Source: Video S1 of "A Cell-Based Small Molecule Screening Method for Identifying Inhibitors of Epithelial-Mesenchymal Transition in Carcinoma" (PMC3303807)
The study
The authors build an imaging screen in NBT-II bladder carcinoma cells, given EGF, HGF or IGF-1 to induce epithelial-mesenchymal transition (EMT), and test targeted small-molecule inhibitors for effects on cell dispersion and growth.

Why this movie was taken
It is a follow-up check of one screened compound, gefitinib, an EGFR inhibitor, on small epithelial colonies. Cells were plated sparsely, grown into colonies for 72 h, kept overnight in medium with test compound where used, then given growth factor just before filming. Six panels, each one colony: top row (labelled Control) growth factor only, A EGF, B HGF, C IGF-1; bottom row gefitinib plus D EGF, E HGF, F IGF-1. Greyscale transmitted light (looks like phase contrast; not stated); no fluorescent marker is shown. Images every 5 min for about 19 h, with a clock in each panel. Gefitinib dose and scale are not given for this movie.

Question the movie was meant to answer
How do the colonies and their cells behave over time under each growth factor, and does gefitinib change this?

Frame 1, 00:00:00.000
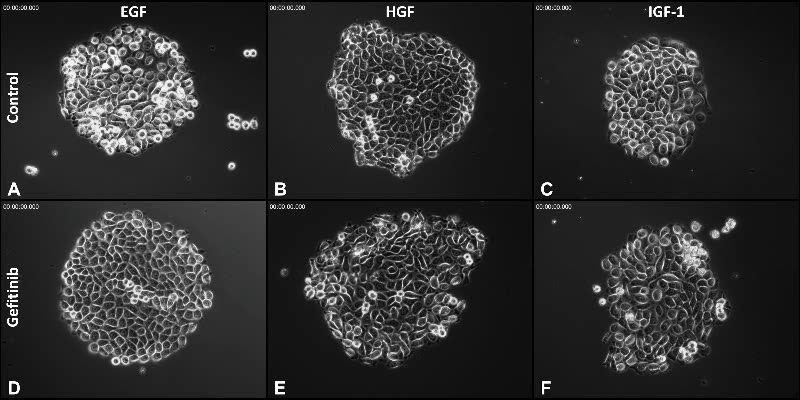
NBT-II bladder carcinoma cells grow as epithelial islands, each cell held to its neighbours by cadherin junctions and desmosomes and anchored to the dish at its base. In other work on this line, EGF, HGF and IGF-1 act through their own receptor tyrosine kinases (EGFR, MET and IGF-1R) on shared Ras-MAPK, PI3K and Src-type pathways, which loosen junctions, remodel actin and set cells crawling apart. Gefitinib blocks EGFR kinase activity, so it should stop EGF directly. Whether it also restrains HGF or IGF-1 will show how far those receptors depend on EGFR.

With growth factor only just added, all six colonies are still cohesive and none has scattered. The cells in the HGF control are polygonal and share continuous borders, and the outermost cells form a compact rim without obvious broad lamellipodia. The gefitinib-EGF colony is similarly tight. The starting states are not identical, though: the EGF control carries many rounded, bright cells, which could be dividing, loosely attached or dying, while the gefitinib-treated HGF and IGF-1 colonies already contain more elongated, less regularly packed cells. Those differences precede any lengthy growth factor response, so each colony is best judged against its own start.

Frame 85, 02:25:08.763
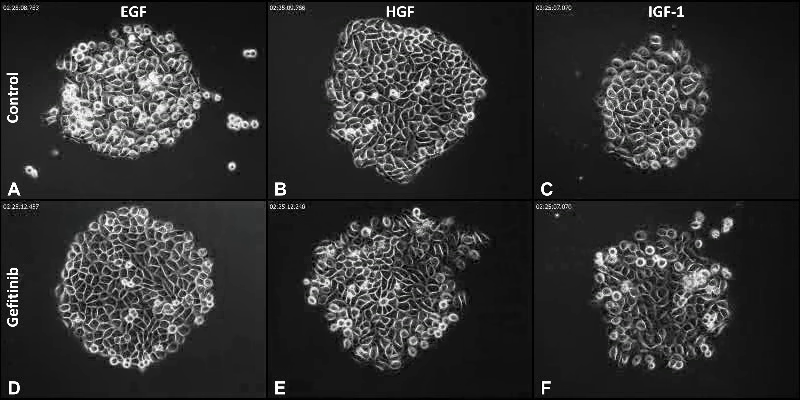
The cells are crawling and trading positions within their colonies, but by about 2.4 h no colony has broken up. Motility therefore comes before dispersal here: actin-driven crawling can probably start within minutes of receptor signalling, while loosening desmosomes and changing gene expression usually takes hours.

The gefitinib-EGF colony is the exception, because its cells crawl far less. Over 15 minutes its cell pattern stays largely recognisable (correlation about 0.7 to 0.8), while the other five colonies have mostly rearranged (mostly 0.1 to 0.35). Some cells still shift, so the drug strongly slows movement without abolishing it, and the outline barely changes.

IGF-1 cells rearrange fastest from the first minutes. Their rim cells stray outward by about 45 min and leave a notch, yet the colony is compact again by now, so contacts held or re-formed. The HGF control starts more slowly, fills the notch in its upper edge and pushes out a blunt point as a continuous sheet. In the EGF control, bright rounded cells regroup and a few cells protrude from the rim.

The gefitinib-HGF colony has a looser corner of elongated cells, hinting that MET signalling may bypass EGFR, but it began irregular. The gefitinib-IGF-1 colony also reshuffles without scattering.

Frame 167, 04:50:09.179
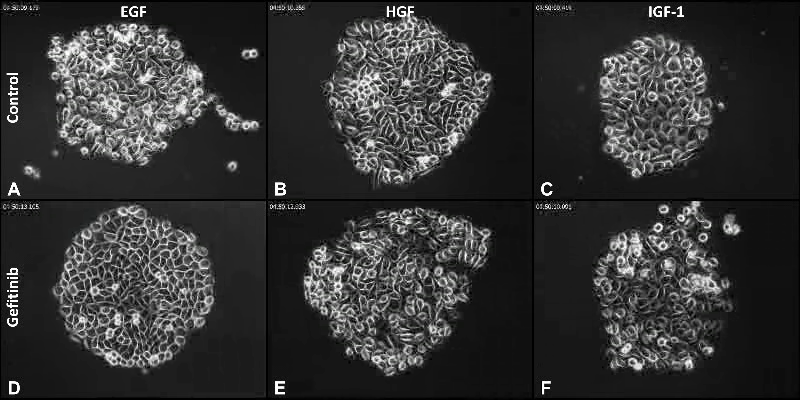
The growth factor-only colonies are now loosening inside before they break apart. Under HGF, cells that shared continuous polygonal borders become slimmer and more separately outlined from about 3.5 to 4 h, while the colony keeps its overall outline. MET signalling is probably weakening cell-cell contacts and reorganising actin, but enough adhesion remains to hold the group together. IGF-1-treated cells also look less tightly tiled, without dispersing.

In the EGF control, cells push out from one side as a narrow chain that first touches the loose cells outside at about 4.2 h, then loses and regains that contact. The loose cells hardly move, so the colony reaches them. A protrusion on the opposite side draws back in, so outward movement is still reversible.

With gefitinib, the EGF colony keeps a round rim of polygonal cells and still moves slowly, as expected if EGFR is blocked, but by about 4.8 h some cells near its centre are becoming slender. The gefitinib-HGF colony stays motile, with elongated cells and an advancing corner, and the gefitinib-IGF-1 colony keeps reshuffling at a ragged edge. Both fit signalling that bypasses EGFR, though their irregular starts limit that inference.

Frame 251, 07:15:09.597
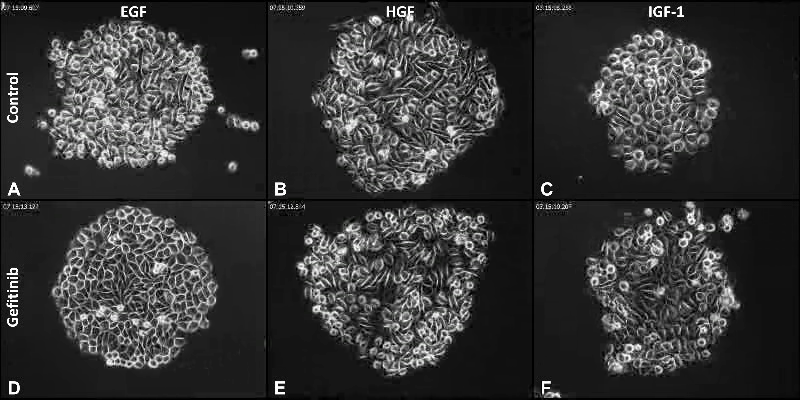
HGF now drives the clearest shape change: its control cells lengthen into spindles, align in short streams across the interior and widen the colony, and from about 6 to 7 h some reach past the top and bottom of the imaged field. MET signalling has probably polarised actin and reduced lateral contact, but the colony stays in one piece, so EMT-like shape precedes scattering.

The gefitinib-HGF cells do much the same. Elongated cells fill the notch below the advancing corner, and the interior thins into darker patches where cells probably flatten or separate. This strengthens the case that MET can act without EGFR kinase activity, although these cells began elongated.

In the EGF control, the chain lasts until nearly 7 h, then parts from the rim and leaves cells outside, so this attachment was temporary. The gefitinib-EGF colony keeps a tight polygonal rim, but cells near its centre become slender and converge on one spot from about 5 to 5.5 h. Crowding or local pulling could shape them so; nothing here separates the two.

IGF-1 cells shuffle at a lumpy rim without dispersing. With gefitinib, they extend a corner that is later evened out, and a second colony begins to enter the same field from about 6 h, so this field is no longer one isolated colony.

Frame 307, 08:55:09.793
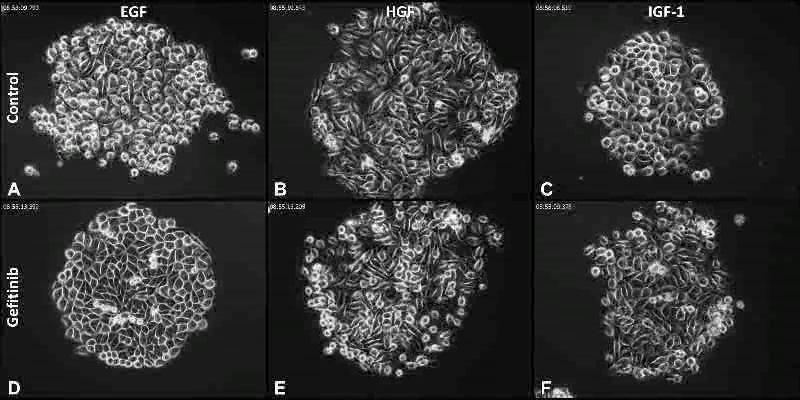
The gefitinib-HGF colony is loosening at its edge, so blocking EGFR is not holding these cells tightly together. It stays crowded and reshuffles until about 8.5 h; then dark gaps open behind the rim and many edge cells stand singly as rounded bodies, while the interior keeps its spindles. MET probably weakens junctions without needing EGFR kinase, as in lung cancer cells where HGF restored ERK and Akt phosphorylation despite gefitinib without restoring EGFR phosphorylation [PMC4941313]. Rounding could also mean poor substrate adhesion.

The HGF control spreads differently: its spindle cells move outward along several edges, some already beyond the field, and leave patchy gaps, yet those in view mostly remain connected.

In the EGF control, rim cells rebuild the bridge to the outlying cells by about 7.75 h, and a second lobe grows on the opposite side from about 8.3 h. Repeated outgrowth suggests persistent protrusive activity. The gefitinib-EGF colony keeps a tight polygonal rim around slender central cells and still rearranges slowly.

IGF-1 cells stay compact; one lower-rim cell appears to divide at about 8.4 h, and two neighbours then slip off the rim as a pair. With gefitinib, they extend and then partly withdraw a side corner, remaining motile but cohesive.

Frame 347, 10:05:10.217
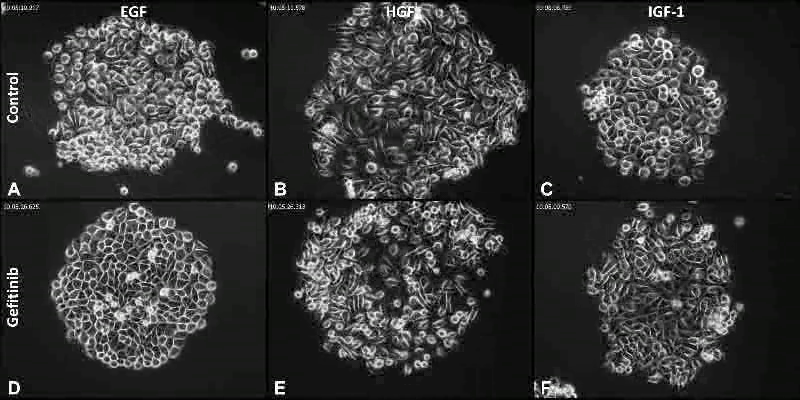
The HGF-treated cells redistribute inside their colonies, with or without gefitinib. In the gefitinib-HGF colony the gaps behind the rim close as many separated rim cells regroup and crowd along one flank, then the centre thins from about 9.9 h, leaving sparse spindles and rounded cells. The HGF control also thins in its lower interior from about 9.7 h, and open space inside it roughly doubles within about an hour. Because it now reaches past several borders of the field, how many cells escape cannot be judged. Weakened junctions plus uneven crawling probably open these areas, though some cells may simply flatten and lose contrast.

In the EGF control, the side lobe withdraws and one cell leaves the lower rim from about 9.1 h, staying outside. Its upper interior loosens by 10 h, so contacts are probably weakening there, while the bridge persists. The gefitinib-EGF colony keeps its polygonal rim and slow movement.

The stray IGF-1 pair comes back to the rim by about 9.9 h, showing that separation remains reversible. With gefitinib, the IGF-1 cells stay elongated and motile without scattering.

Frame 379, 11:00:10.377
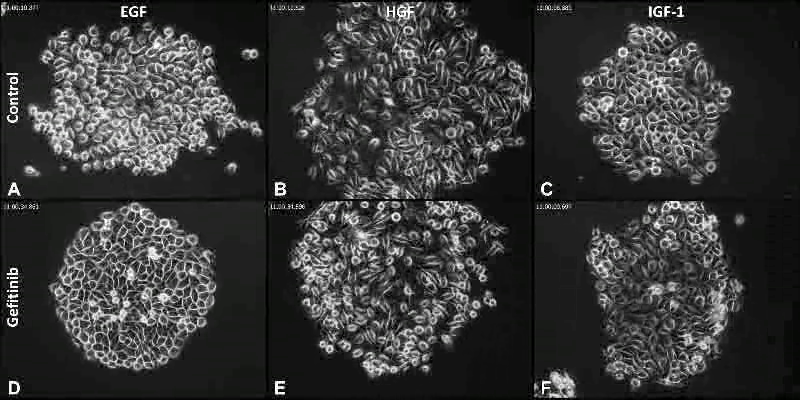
The HGF colonies refill some of the areas that had thinned, so individual openings reflect cells trading places, but the HGF control keeps losing packing overall: open space inside it grows to roughly a tenth or more of its visible area by 11 h. In the gefitinib-HGF colony, where open space does not grow, the crowded flank disperses and rounded or spindle cells occupy the sparse centre from about 10.7 h. The HGF control restocks its lower interior with aligned spindles while a new sparse area opens along one flank. Contacts are probably weak and short-lived enough for cells to slide past each other, yet most cells in view still lie close together, and blocking EGFR does not prevent this.

In the EGF control, the single cell below the rim crawls back and rejoins the colony by about 10.5 h. A lower flank pushes out a new group from about 10.7 h, and the bridge persists.

The gefitinib-EGF sheet keeps its polygonal rim. Bright clumps persist on it, which suggests loosely attached or dying cells more than brief mitoses. IGF-1 cells briefly stray from the lower rim but stay cohesive. With gefitinib, they reshape one flank while the interior looks thinner.

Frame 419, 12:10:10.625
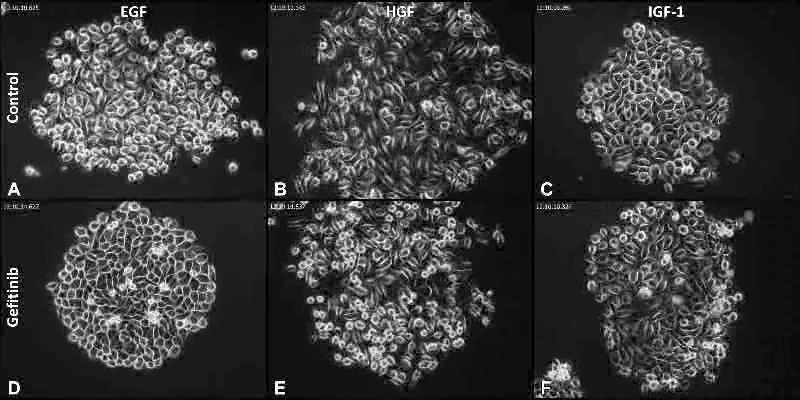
The HGF-treated cells keep exchanging neighbours while their packing loosens. With gefitinib, the colony's lower centre opens near 11.4 h and then refills, largely with rounded cells. From about 11.75 h the flanks indent, leaving upper and lower crowded regions, and by 12.2 h a small cluster sits just off one flank with a few cells apart above it. MET probably keeps contacts weak without EGFR kinase activity, though earlier splits here reversed. The HGF control fills its sparse flank and spreads its lower edge outward, while other areas thin.

The EGF control loosens more widely: a notch opens in its upper rim by 12.2 h, and slim, separately outlined cells occupy much of the interior, suggesting that junctions are weakening beyond the edge. The gefitinib-EGF sheet keeps its polygonal rim, slender centre and bright clumps.

One IGF-1 cell slips off the lower rim from about 11.6 h, but most neighbours stay tightly tiled. A smooth dark patch appears among cells near the upper flank from about 11.3 h, either a gap or a flat cell. With gefitinib, the IGF-1 cells extend an upper corner that touches a blurred, nearly motionless body by about 11.4 h, probably a dead or floating cell, while the second colony keeps advancing into their field.

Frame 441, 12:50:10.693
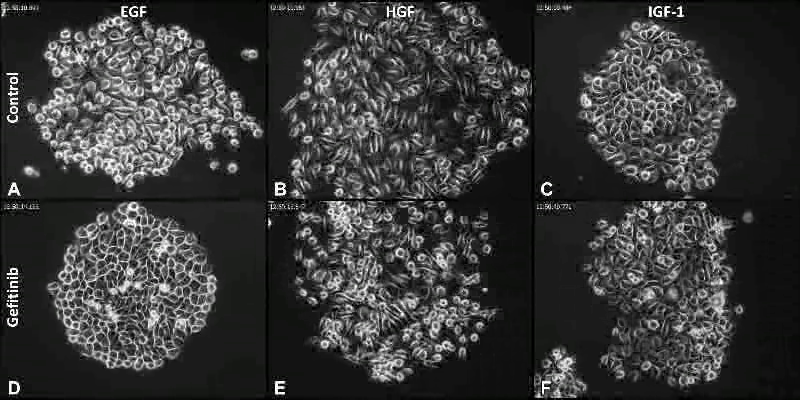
Gefitinib-treated IGF-1 cells are still remodelling their contacts. Their upper corner pulls back from the blurred, motionless body by about 12.4 h, and one flank indents, leaving denser upper and lower groups still joined along the other side. IGF-1R signalling probably sustains crawling without EGFR kinase activity, but adhesion still prevents dispersal.

In the gefitinib-HGF colony, cells fill much of the indentation between the crowded regions by about 12.7 h, so this split also reverses. Its upper flank then becomes sparse, with rounded cells standing singly, while spindles pack the lower interior. The HGF control opens a thin area toward one flank from about 12.6 h, behind a rim that remains populated.

EGF control cells close the upper notch, though their interior stays loose; that notch was therefore not lasting scattering. The stray IGF-1 cell regains the rim by about 12.4 h, and the smooth dark patch beside the upper flank persists. The gefitinib-EGF sheet barely changes: its polygonal rim holds, and 15 minutes of crawling leaves most of its cells recognisable in place, consistent with sustained EGFR blockade.

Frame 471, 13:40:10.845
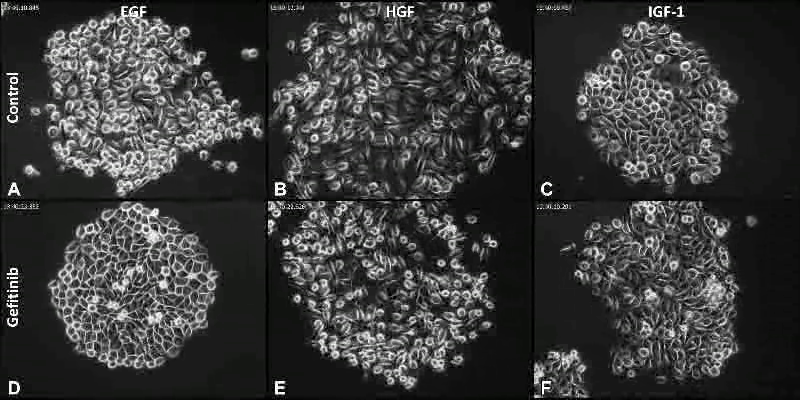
The gefitinib-HGF cells now spread out evenly instead of splitting into two groups. They fill the flank indentation, round out the lower colony by about 13.25 h, and many stand as single rounded or short spindle cells. A new gap then opens along the upper flank from about 13.5 h, leaving a few cells outside it. Contacts therefore look weak across the whole colony, probably through MET signalling that does not need EGFR kinase activity. The HGF control partly refills its sparse flank, while its lower centre thins.

In the EGF control, cells draw the lower rim into a blunt point from about 13.1 h and thicken the base of the bridge, while the interior stays loose.

Gefitinib-treated IGF-1 cells send spindles from the upper corner toward the blurred body from about 13 h and draw most of them back by 13.7 h, when a slender cell lies just off the opposite flank. The IGF-1 control evens out its lower rim around the persisting dark patch. The gefitinib-EGF sheet keeps its polygonal rim, still showing no sign of EGF-driven loosening there, although its central cells remain slender.

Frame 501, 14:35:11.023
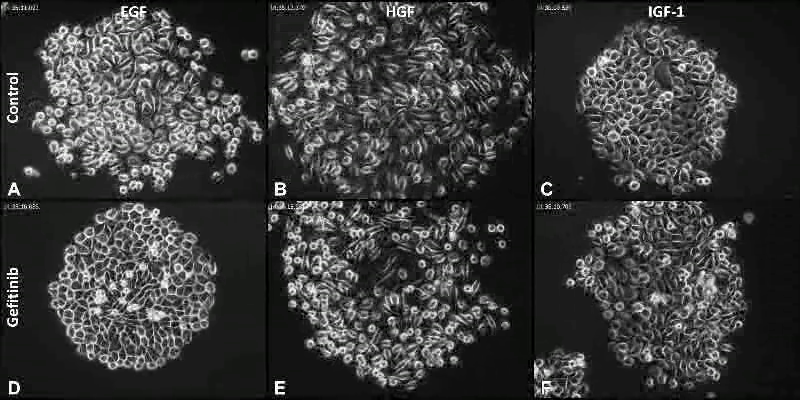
EGF control cells are now losing cohesion around much of their rim. Cells separate at the upper flank from about 14 h, and by 14.6 h the lower point and the bridge have frayed into loosely spaced, rounded cells. EGFR signalling is probably weakening junctions while sustaining crawling, but earlier detachments reversed, so this may not last. The gefitinib-EGF sheet keeps a smooth polygonal rim, the opposite outcome.

In the gefitinib-HGF colony, the even spread I described was brief: from about 14 h cells crowd into the flanks and lower rim, leaving a sparse centre crossed by a few long spindles, and the side facing the outlying cells is indented by 14.6 h. Motility and weak contacts thus persist despite gefitinib. HGF control spindles instead refill their lower centre.

The IGF-1 control stays compact around its smooth-edged dark patch, either a gap or a very flat cell. With gefitinib, IGF-1 cells reach toward the motionless body above them by about 14.3 h, then partly withdraw, while the flank indentation shallows.

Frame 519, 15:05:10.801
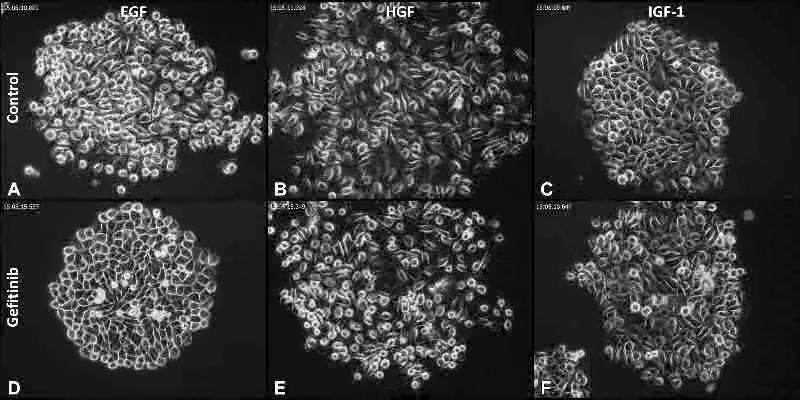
The EGF control cells recapture some neighbours, but the colony stays looser than before the fraying: open space inside it remains several times what it was at 10 h. The upper flank evens out, the loose cells on the bridge side gather into a narrow arm from about 14.9 h, and the lower point draws back into a blunt rim, leaving a cell outside. EGFR signalling probably keeps junctions weak and motility high while enough adhesion survives for cells to regain contact. The gefitinib-EGF sheet keeps its polygonal rim.

In the gefitinib-HGF colony, rounded and spindle cells move into the sparse centre and fill the indented side, bringing the upper outlying cells close to the rim by about 14.9 h; a smaller central gap persists and a loose group projects from the lower flank. HGF control cells thin again across their lower interior, showing the same turnover without gefitinib.

The IGF-1 control stays cohesive as its inner patch narrows, whether neighbours closed a gap or a flat cell contracted. With gefitinib, IGF-1 cells draw one flank into a point, and a few bright round cells stand out inside, perhaps dividing or loosely attached.

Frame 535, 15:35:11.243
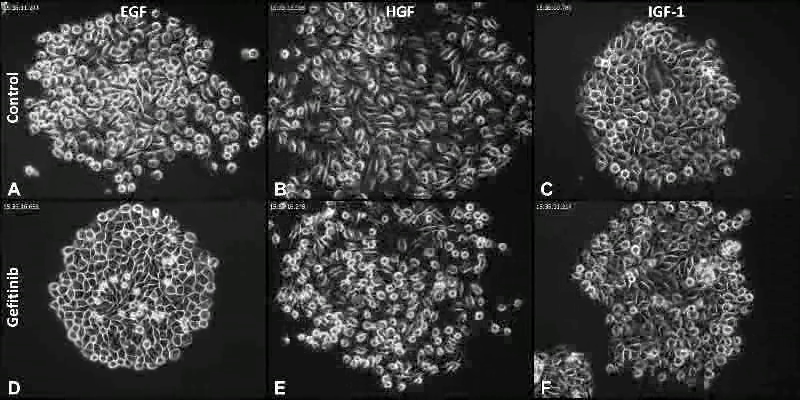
The gefitinib-HGF cells keep relocating their sparse areas, so blocking EGFR still leaves weakly bound, motile cells. Rounded and short spindle cells fill the central gap by about 15.5 h while the upper interior thins, leaving scattered spindles there. The loose group on the lower flank loses its link to the rim, leaving a few cells outside, though earlier separations often reversed. HGF control cells do the same without the drug, restocking the lower interior as an upper area thins from about 15.25 h.

In the EGF control, the narrow bridge-side arm loosens into a broad fringe of separate rounded cells by 15.5 h, and a few cells cluster just below the rim. Junctions there probably form and fail repeatedly. The gefitinib-EGF sheet keeps its polygonal rim, while its central cells are slender and converge among the bright clumps.

IGF-1 control cells stay cohesive as their inner patch lengthens again. With gefitinib, IGF-1 cells broaden the pointed flank above a deeper indentation. Of the bright round cells inside, at least one appears to become a pair by about 15.3 h before they lose their brightness, which fits division; a separate bright pile near one flank persists.

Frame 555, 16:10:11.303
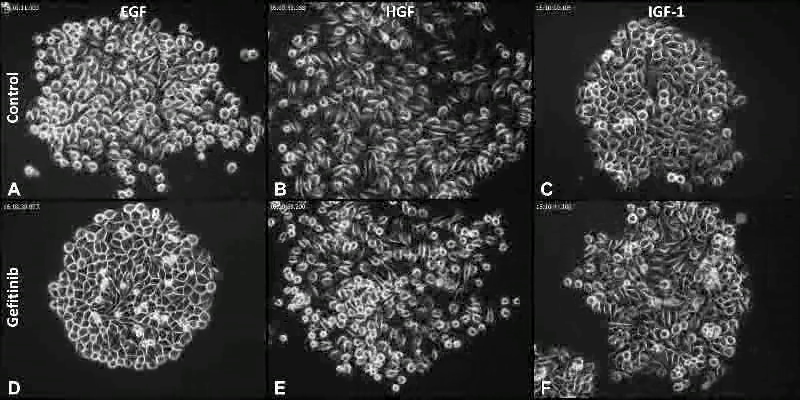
The gefitinib-HGF cells gather again instead of dispersing further. They fill the thin upper interior by about 15.75 h, and by 16.1 h rounded cells crowd beside the centre while aligned spindles occupy the upper area and a new sparse patch opens toward the lower flank. Most of the cells I described outside that flank now lie near the rim, with a pair still apart. MET probably sustains this motility and weak adhesion without EGFR kinase activity. HGF control spindles stay connected as their upper flank remains thin.

In the EGF control, the cells below the rim line up as a loose chain reaching back toward the colony, and the bridge-side fringe narrows, so contacts keep re-forming. The gefitinib-EGF sheet keeps its polygonal rim and slender centre.

IGF-1 control cells narrow their inner patch to a slit. Two rounded cells at the lower rim brighten from about 15.9 h and then draw together, so they look like neighbours meeting more than one cell dividing. With gefitinib, IGF-1 cells withdraw the upper flank, leaving the side point more prominent, and the interior holds more spindles, yet the colony stays joined.

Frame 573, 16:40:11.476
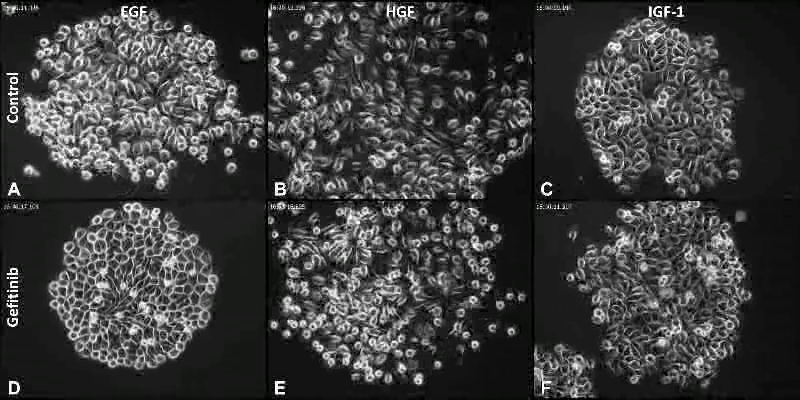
HGF control cells now separate more widely than before. The thin upper flank extends into the interior by 16.5 h, leaving short spindles and rounded cells standing singly while neighbours remain crowded along the lower edge. MET signalling probably keeps contacts weak enough for cells to drift apart, though some earlier openings refilled. A bright clump appears in the lower interior from about 16.5 h, perhaps rounded or piled-up cells. The gefitinib-HGF cells likewise spread out of the crowded patch beside the centre, and more sit alone off the lower flank, so EGFR blockade does not restore cohesion.

EGF control cells recapture most of the chain below the rim, but slim, separately outlined cells still fill the interior. The gefitinib-EGF sheet keeps a polygonal rim around slender cells that converge near its centre.

Gefitinib-treated IGF-1 cells fill the flank indentation from about 16.4 h, rounding the colony and leaving a cell outside, while the second colony comes within about a cell's width of their lower edge. Any late outward movement on that side may therefore involve contact with neighbours. In the IGF-1 control, the bright pair is taken back into the rim and the inner slit widens, while the colony stays cohesive.

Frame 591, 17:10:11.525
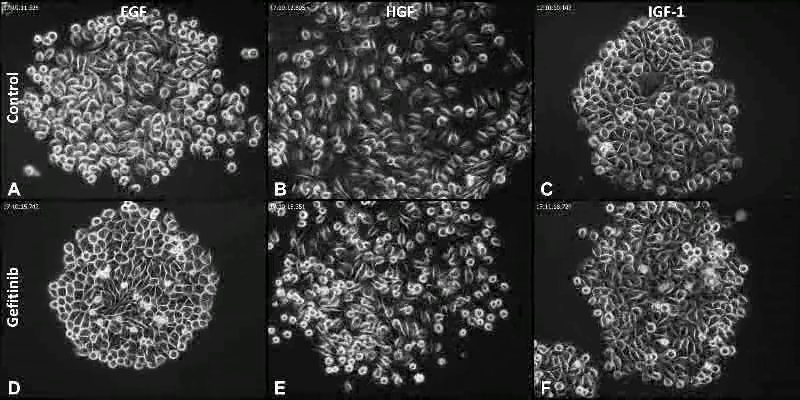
The HGF-treated cells keep drifting apart, with or without gefitinib. In the gefitinib-HGF colony, the aligned spindles of the upper interior break formation by about 16.8 h, leaving short spindles and rounded cells spread more evenly, while others gather in loose groups along both flanks. Alignment is evidently temporary, probably because MET keeps contacts weak without EGFR kinase activity. HGF control cells now thin across the lower interior as well, with spindles lined up toward one lower flank. The bright clump there no longer stands out, which argues against a lasting pile of dead cells.

In the EGF control, cells open gaps near the base of the bridge but stay gathered beyond it, and the interior remains loose. The gefitinib-EGF sheet keeps its polygonal rim and slender centre.

IGF-1 control cells round out their inner patch while the seam below it closes, so cohesion persists. With gefitinib, IGF-1 cells advance the upper flank and the outlying cell there, slender until about 17.1 h, now appears rounded near the rim; a few bright round cells reappear inside, and the lower edge now nearly meets the second colony.

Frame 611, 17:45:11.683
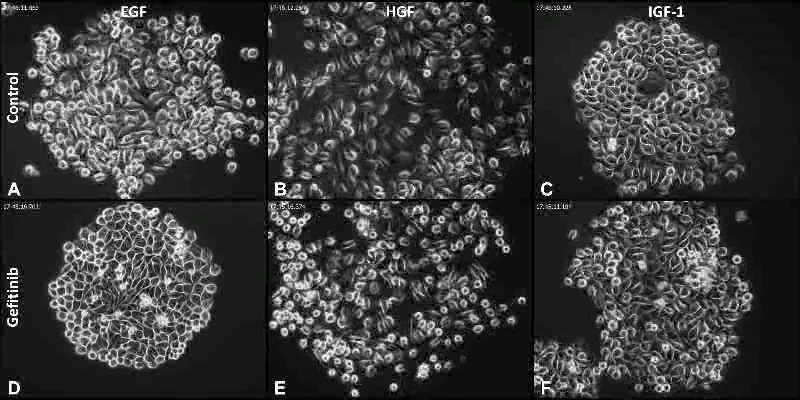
The HGF-treated cells are sorting into crowded and empty areas, so weak contacts still let them slide apart and regroup; open space now takes up roughly a quarter of the visible HGF control, about twice its share with gefitinib. With gefitinib, rounded cells pack along one flank as a gap opens beside them in the upper interior from about 17.5 h, and a loose string of cells reaches out from the opposite lower flank. HGF control cells gather into a rounded cluster at the lower flank from about 17.6 h, replacing the aligned spindles and leaving the interior beside it sparse.

In the EGF control, cells push a new point from the lower rim by 17.5 h while the bridge base refills, and a small group loosens at the upper flank. The gefitinib-EGF sheet keeps its polygonal rim, with slender cells converging on its centre.

IGF-1 control cells shrink their inner patch to an oval and line up side by side along the lower rim, still cohesive. With gefitinib, IGF-1 cells build the upper flank into a lobe above a deepening indentation, and by 17.8 h a few cells bridge to the second colony. The bright pile near the other flank persists, which suggests heaped or loosely attached cells more than mitoses.

